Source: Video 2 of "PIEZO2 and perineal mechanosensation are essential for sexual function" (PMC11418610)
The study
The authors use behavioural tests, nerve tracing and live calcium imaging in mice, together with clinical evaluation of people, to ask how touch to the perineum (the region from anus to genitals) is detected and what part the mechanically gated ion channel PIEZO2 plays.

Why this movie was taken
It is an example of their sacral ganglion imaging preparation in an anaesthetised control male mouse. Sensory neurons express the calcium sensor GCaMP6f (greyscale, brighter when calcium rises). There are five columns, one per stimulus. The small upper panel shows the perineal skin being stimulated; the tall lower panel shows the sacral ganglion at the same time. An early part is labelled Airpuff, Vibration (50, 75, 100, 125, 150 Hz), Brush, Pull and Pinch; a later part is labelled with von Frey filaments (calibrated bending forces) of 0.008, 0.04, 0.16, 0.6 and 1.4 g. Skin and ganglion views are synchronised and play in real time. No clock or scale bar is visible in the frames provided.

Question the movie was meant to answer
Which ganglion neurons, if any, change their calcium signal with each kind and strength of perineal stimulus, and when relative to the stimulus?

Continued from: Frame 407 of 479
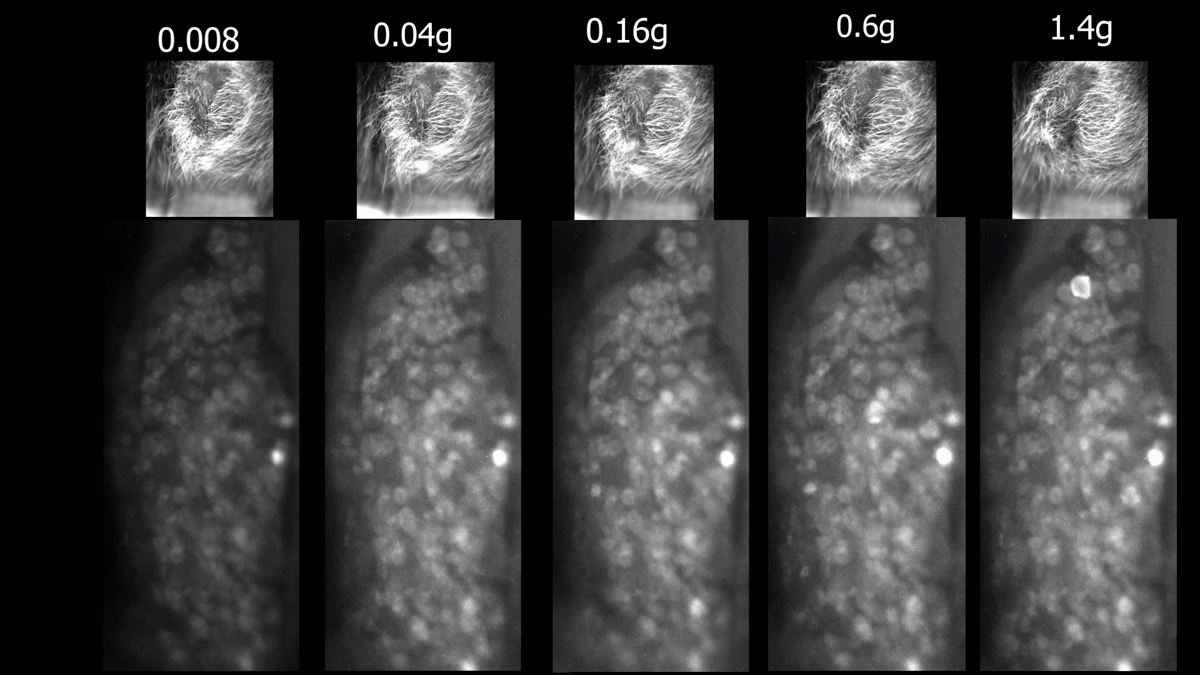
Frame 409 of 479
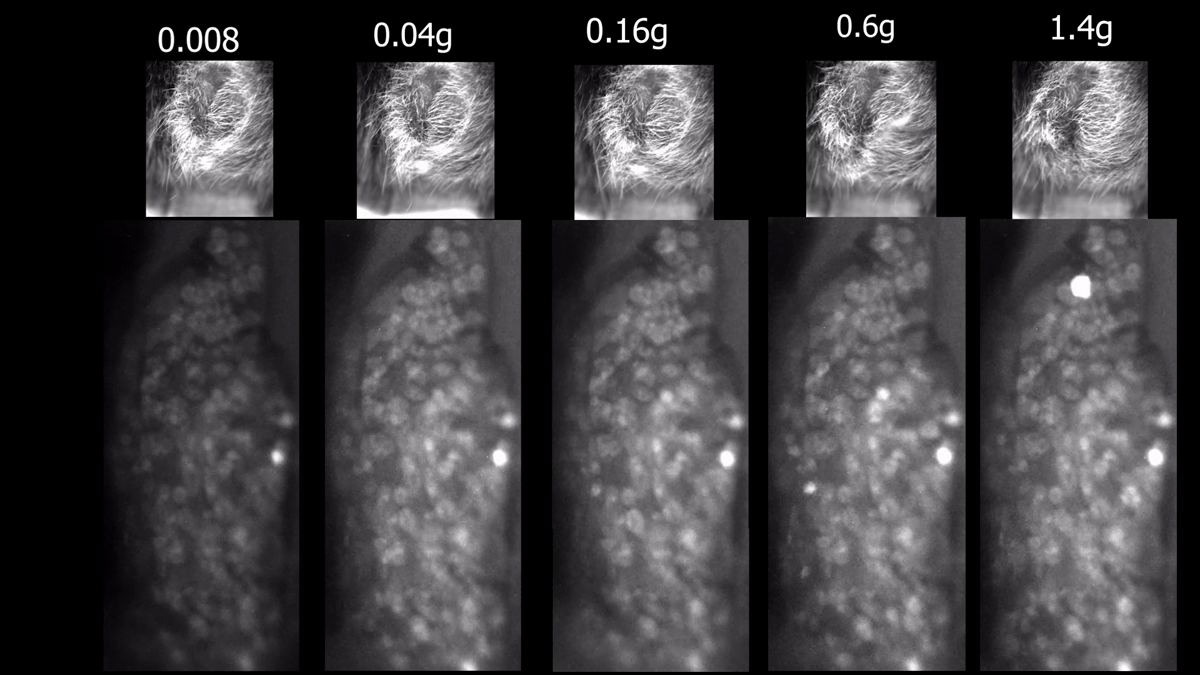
The high-force afferent under 1.4 g is still being driven. The ring-like soma brightens so much that its dark nuclear centre disappears within one frame, then stays at that level. Calcium probably accumulates as spikes arrive faster than it can be cleared, while a saturated display and glow from cytoplasm around the nucleus hide the ring, so the true peak cannot be read. With few other cells responding, one receptive field is probably being pressed strongly.

Under 0.6 g, activity shifts among neighbours: a small mid-ganglion soma and another toward the ganglion's edge brighten as the adjacent larger mid-ganglion cell fades. The rise begins before the hair across the skin is plainly displaced, so the filament was probably already in contact and is now moving into new fields.

At 0.16 g the lower touch cell dims. At 0.04 g a bright object briefly sweeps the skin view without recruiting neurons. At 0.008 g the lower cell rises only faintly, and no other cell responds.

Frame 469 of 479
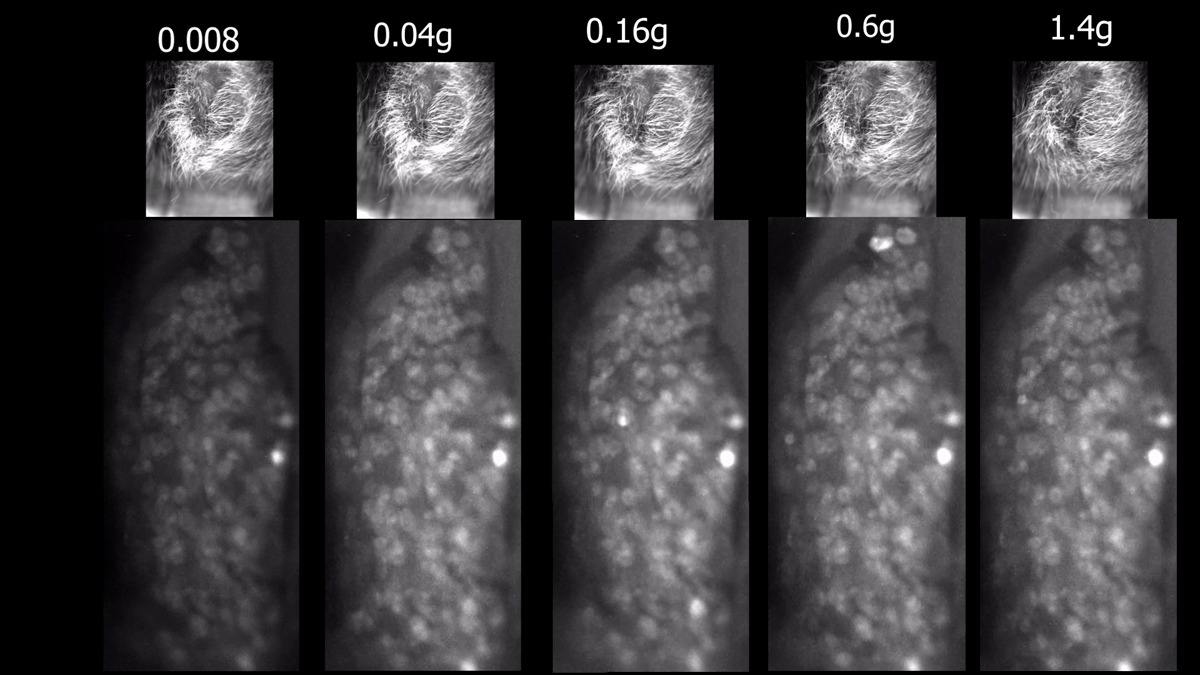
The 1.4 g afferents fall silent once the press ends, while touch cells keep firing at lighter forces. The saturated ring-like neuron first dims enough to show its ring again, then goes dark as the filament crosses the midline and flattens the hair. Activity passes to mid-ganglion and lower cells, then to a tip cell and a small edge soma. With the filament gone, nearly all reach rest within about ten frames, so little firing outlasts contact.

At 0.6 g, a tip cell brightens, weakens and flares again, exceeding its 1.4 g signal. Response size therefore does not simply follow nominal force, probably because placement and actual pressing vary; this qualifies the earlier note that heavier filaments drive larger signals.

The low-threshold lower cell fires at every force from 0.008 to 1.4 g, strengthening its identity as a very sensitive touch afferent. At 0.008 g it flares briefly near 426 and then repeatedly from about 433 to 450, after a tip cell and the large mid-ganglion cell rise weakly; these signals are easy to miss because that column is dim. The ring-like cell stays dark at 0.6 g, which is compatible with a higher threshold but also with a missed receptive field.

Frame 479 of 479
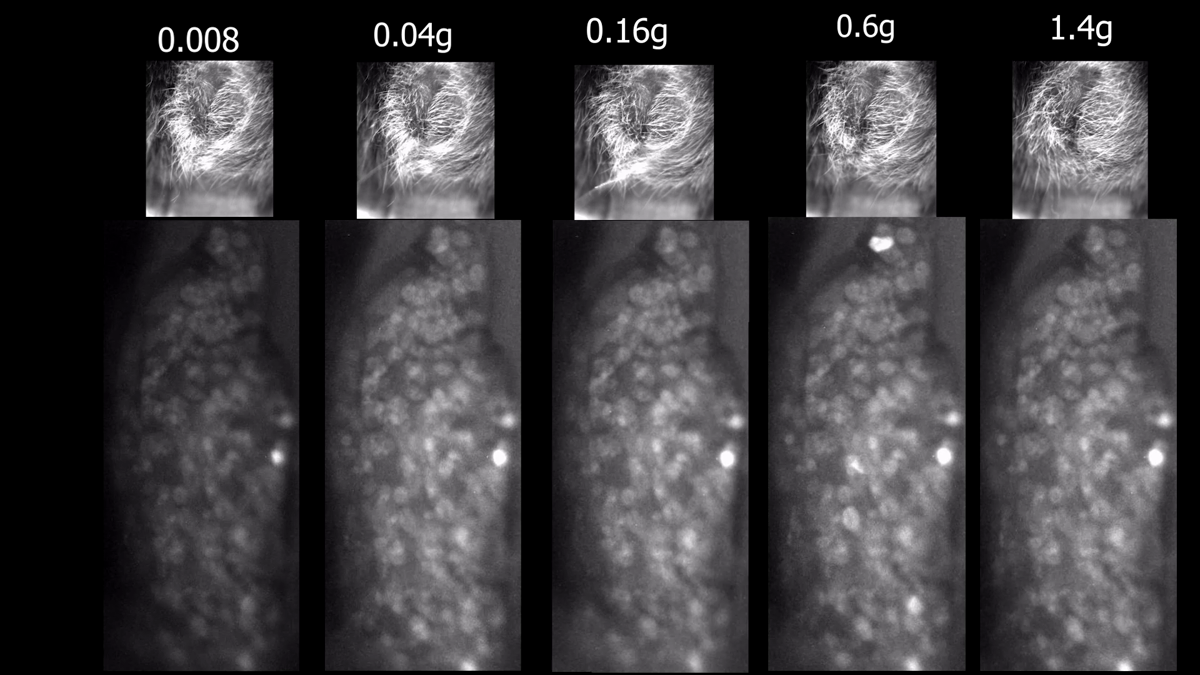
The lightest filament again appears to excite the low-threshold lower cell: it brightens at 0.008 g near frame 474, fades within a few frames and starts to rise again. This repeats the earlier flares at that force, so a chance spontaneous event is less likely, but contact is not visible and no exact threshold can be set. The same cell also flares and fades at 0.04 and 0.16 g, and brightens at 0.6 g while remaining lit.

At 0.6 g, one tip cell keeps firing as its neighbour falls silent. A lower mid-ganglion soma joins, then dims as a smaller one above it lights, probably as pressure shifts between receptive fields. At 0.16 g, a small mid-ganglion soma gives way to a brief flare of its larger neighbours, and the ganglion is nearly quiet by the end even though the filament is still beside the hair, so its presence alone is not enough.

The 1.4 g neurons stay at rest. The movie therefore ends with recruitment depending on force, site and contact; with no PIEZO2-deficient comparison, it cannot identify the channel.

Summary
Sacral sensory neurons carry touch from perineal skin to the spinal cord. Skin or hair movement opens mechanically gated channels in their endings. Spikes reaching the soma raise calcium, so GCaMP6f brightens. The frames carry no clock, so times are frame numbers.

The ganglion began near rest (frame 1). By frame 61 a first vibration bout, a brief faint puff and the start of pinch and pull had each raised calcium in overlapping sets, and all five stimuli had done so by 121. Blurring of the disc's edge shows five vibration bouts (about 43–62, 79–98, 115–134, 151–170, 187–206), and the active set changed between them. In pinch, touch cells fired about six frames before a group of upper and tip somata. A sustained airpuff drove a broad ensemble at 181, after most pinch neurons had gone quiet on release. Activity was falling by 240.

After the cut at 241, filaments recruited smaller sets that changed as contact moved. At 298 the 1.4 g filament pushed the skin, and tip and upper cells flared in the same frame. A lower touch cell fired at every force, including 0.008 g (348, 360, 394, 433–450, 474). Most flares faded between contacts, so firing probably depends largely on ongoing or changing deformation.

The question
The movie answers this largely. Airpuff, vibration, brush, pull and pinch each recruit identifiable neurons, in overlapping sets, pinch the most. Filaments of 0.04 to 1.4 g also do so, with more cells at higher force; 0.008 g repeatedly raises one cell's signal. Where the stimulus is visible, as with the disc and the 1.4 g press, calcium rises within a few frames of movement. It usually falls soon after the stimulus ends, although a few cells outlast vibration, pinch or brush.

Thresholds remain unresolved because contact is often unclear at light forces and placement varies. The five bouts match the number of listed frequencies and probably follow their order, but they are not labelled and the disc's blur differs between them, so frequency and amplitude preferences cannot be separated. Some cells also flash without stimulation. One control male, without a PIEZO2-deficient comparison, cannot show PIEZO2's role.

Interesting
1. Airpuff strongly activates more neurons (about 173–181) than any filament, probably because it bends hairs across many receptive fields; counting weak responses, the broadest 1.4 g moments are similar. I am confident of the breadth, less of the cause. Puffing before and after shaving, and deflecting single hairs, would test it.

2. An upper and a small edge soma stay bright after pinch (181, 240). This could be afterdischarge, which might prolong a noxious signal, or slow calcium clearance; the edge soma also flickers without visible contact in the filament trials, so spontaneous firing is possible there. Confidence in the cause is low; recording spikes alongside GCaMP6f would separate these.

3. Two classes emerge when the same somata are followed across columns. The lower touch cell answers every stimulus and every filament. A tip cell, the ring-like cell and another upper soma answer pull, pinch and 1.4 g strongly but not airpuff or vibration, and respond little or not at all to brush and filaments up to 0.16 g; the upper soma also fires strongly at 0.6 g. They may be low- and high-threshold afferents. Confidence is fairly high for the first and moderate for the second, whose fields lighter stimuli may have missed. Force-controlled indentation at mapped sites, then marker staining of the same cells, would test this; deleting PIEZO2 would show which responses need it.

